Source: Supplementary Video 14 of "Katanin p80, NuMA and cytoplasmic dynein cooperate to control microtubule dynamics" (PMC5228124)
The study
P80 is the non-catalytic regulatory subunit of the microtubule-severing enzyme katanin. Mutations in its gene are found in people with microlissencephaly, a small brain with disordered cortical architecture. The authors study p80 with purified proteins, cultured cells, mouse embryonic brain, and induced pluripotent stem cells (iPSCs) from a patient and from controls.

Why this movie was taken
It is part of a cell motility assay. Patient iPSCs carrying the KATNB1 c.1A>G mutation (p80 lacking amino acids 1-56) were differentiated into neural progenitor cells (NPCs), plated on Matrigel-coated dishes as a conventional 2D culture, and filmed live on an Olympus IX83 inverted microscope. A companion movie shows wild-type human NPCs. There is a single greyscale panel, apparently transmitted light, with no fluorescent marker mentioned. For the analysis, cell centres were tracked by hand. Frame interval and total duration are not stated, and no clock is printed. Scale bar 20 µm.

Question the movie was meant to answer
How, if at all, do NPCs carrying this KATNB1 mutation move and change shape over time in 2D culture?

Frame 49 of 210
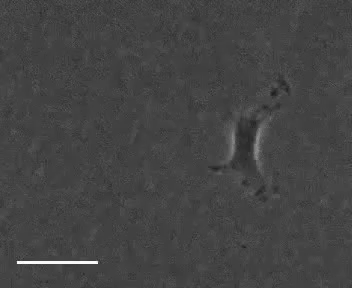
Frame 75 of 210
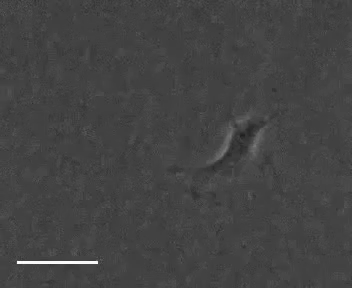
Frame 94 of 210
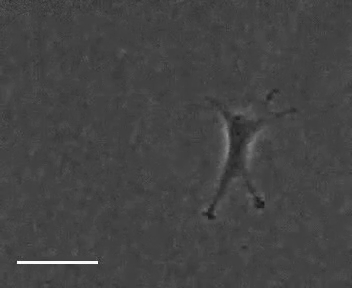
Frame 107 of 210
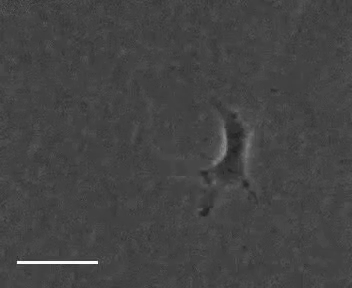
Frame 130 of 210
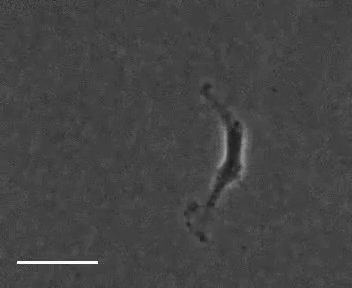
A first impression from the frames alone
Successive arms appear to return to the same few spots on the matrix. The frames show arm tips ending near the same two places on separate visits. Side-arm tips lie within roughly 3 µm of each other around frames 72-78, 102, 114 and 144-148, although the body rotates and reshapes in between. Feet on the other side of the fork end fall within roughly 3 µm of each other around frames 48-54, 94-96, 114 and 156. My notes linked regrowth only within frames 94-130; this is a wider pattern. Possible causes (inference) are adhesive hot spots in the Matrigel, adhesion material left by earlier arms, surviving membrane too thin to see, or a fixed outgrowth site in the cell. If real, the cell may be held in place because it keeps probing the same points. Chance is a serious alternative: the body hardly moves and arms tend to have similar lengths.

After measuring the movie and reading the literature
One cell arm regrows repeatedly along one line
In one nearly stationary patient-derived neural progenitor, an arm grew out along the same line four times and turned back at about the same place on three of them, but the second proposed "favourite spot" does not hold up and a still cell with arms of similar length can explain much of it.

Tests that would be needed to claim memory or a sticky spot cannot be run here: there is one patient cell, no membrane or adhesion marker, and no stationary wild-type cell. The tests that could be run mostly went against the wider claim. Automated detection of arm episodes shows no consistent excess of recurring directions (p 0.16-0.998), and the second proposed spot fails.

What is seen is narrower. The progenitor hardly moves, but repeatedly puts out and withdraws thin arms from one end. The file holds only about 46 real time points, so several of the reader's visits are one visit: frames 72-78 belong to one arm present from about frame 52 to 83. Counting separate outgrowths, an arm grew west along one line four times. In three of four, the outermost tip lay at nearly the same place (0.52 µm rms by hand; 0.23-0.40 µm along the line by machine at the two thresholds that detect the faint first arm, 1.4-3.4 µm at the two that do not). Two of three returns followed a gap with no visible arm; before the third a stub remained. On the fourth visit the arm ran straight through and about 12 µm beyond, with no pause. So this is a reused line, not a demonstrated end point.

On the south-east side the maximal tips scatter by 4.6 µm rms over four outgrowths; the matching frames catch arms in passing.

The best explanation (inference) is ordinary: the body wanders less than 2 µm, arms are 13.9 ± 2.6 µm long, they sprout from a few persistent corners, and the later west arms advance alike in their first two time points. Against this, the three west turning points agree better than length scatter predicts (p 0.006-0.017, uncorrected for choosing that arm) and the tightest angle triple has p = 0.02. A trace from an earlier arm remains possible: a dot appears intermittently near the faded south-east arm and a seemingly detached fragment precedes the last west visit. Neither can be told from a faint arm, and my search for residue failed its positive control.

The source paper plots only centre movement (Fig. 4i) and stains the cells for Nestin (Fig. S4a). The wild-type cells travel away, so nothing here links the pattern to p80. The nearest opened paper shows footprint memory of whole epithelial cells; new here is only a description from one cell. Whether revisiting holds the cell in place is untested.

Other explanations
1. Trace left by an earlier arm (adhesion remnant, thin fibre, footprint), about 20%. For: lab-fixed line; a dark dot at (252,191) px at tp14 and tp17-20 around the faded SE arm before an arm grows there; an apparently detached fragment at (178-200,168) at tp31 before D. Against: the dot is absent at tp16, drifts a few px, and may be a faint arm tip; D passes the shared place without pausing; no residual darkening on the west strip during absences, though that measure failed its own positive control on the faint arm of tp13-18, so it counts neither way.
2. Pre-existing sticky spot or fibre in Matrigel, about 10%. For: lab-fixed line. Against: D runs through; nothing visible at tp1-8 (weak).
3. Chance plus choice of frames and arm, about 10%. For: tests; SE fails; one cell. Against: A-C precision.
4. Drift or codec ghost as cause of the west pattern: unlikely (<2%); background stable and the arm appears on keyframe-refreshed images, frames 97-101 and 145-147. Compression does limit seeing thin residues.
'Held in place because it probes the same points': untested; low motility may equally cause the revisits.

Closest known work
Nearest opened: PMC8257581, Cell migration guided by long-lived spatial memory (opened by passage). MDCK cells on patterned fibronectin leave footprints that favour polarisation toward visited ground, with incremental overshoot of its edge. Same: return to visited ground. Differs: whole-cell movement over 48-96 h with a substrate-conditioning test, versus single arms of one stationary neural progenitor with no such test. Left as new: only the description of one arm reusing a line in one NPC. Not opened, abstract openings only: PMC7614879 (retraction fibres as memory of interphase shape); PMC3914813 (lamellipodia that repeatedly appear and retract in all directions). A single KATNB1 search found no paper on arm revisits.

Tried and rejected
My first draft said the fourth visit 'first halts' 1-2 µm from the shared place; automated reach shows no halt, so this is withdrawn. Hand-picked angle p-values are not trusted, as automated tests did not reproduce them (p up to 0.998). Threshold dependence: west agreement holds at -8 and -10, fails at -12 and -15. Residual-darkness test failed its positive control. Rotated body-frame test confounded. Segmentation after about tp29 covers only part of the cell and misfires at tp38; tp10-30 used. Time points near keyframes first mis-assigned, redone. The wild-type sheet failed once, redone.

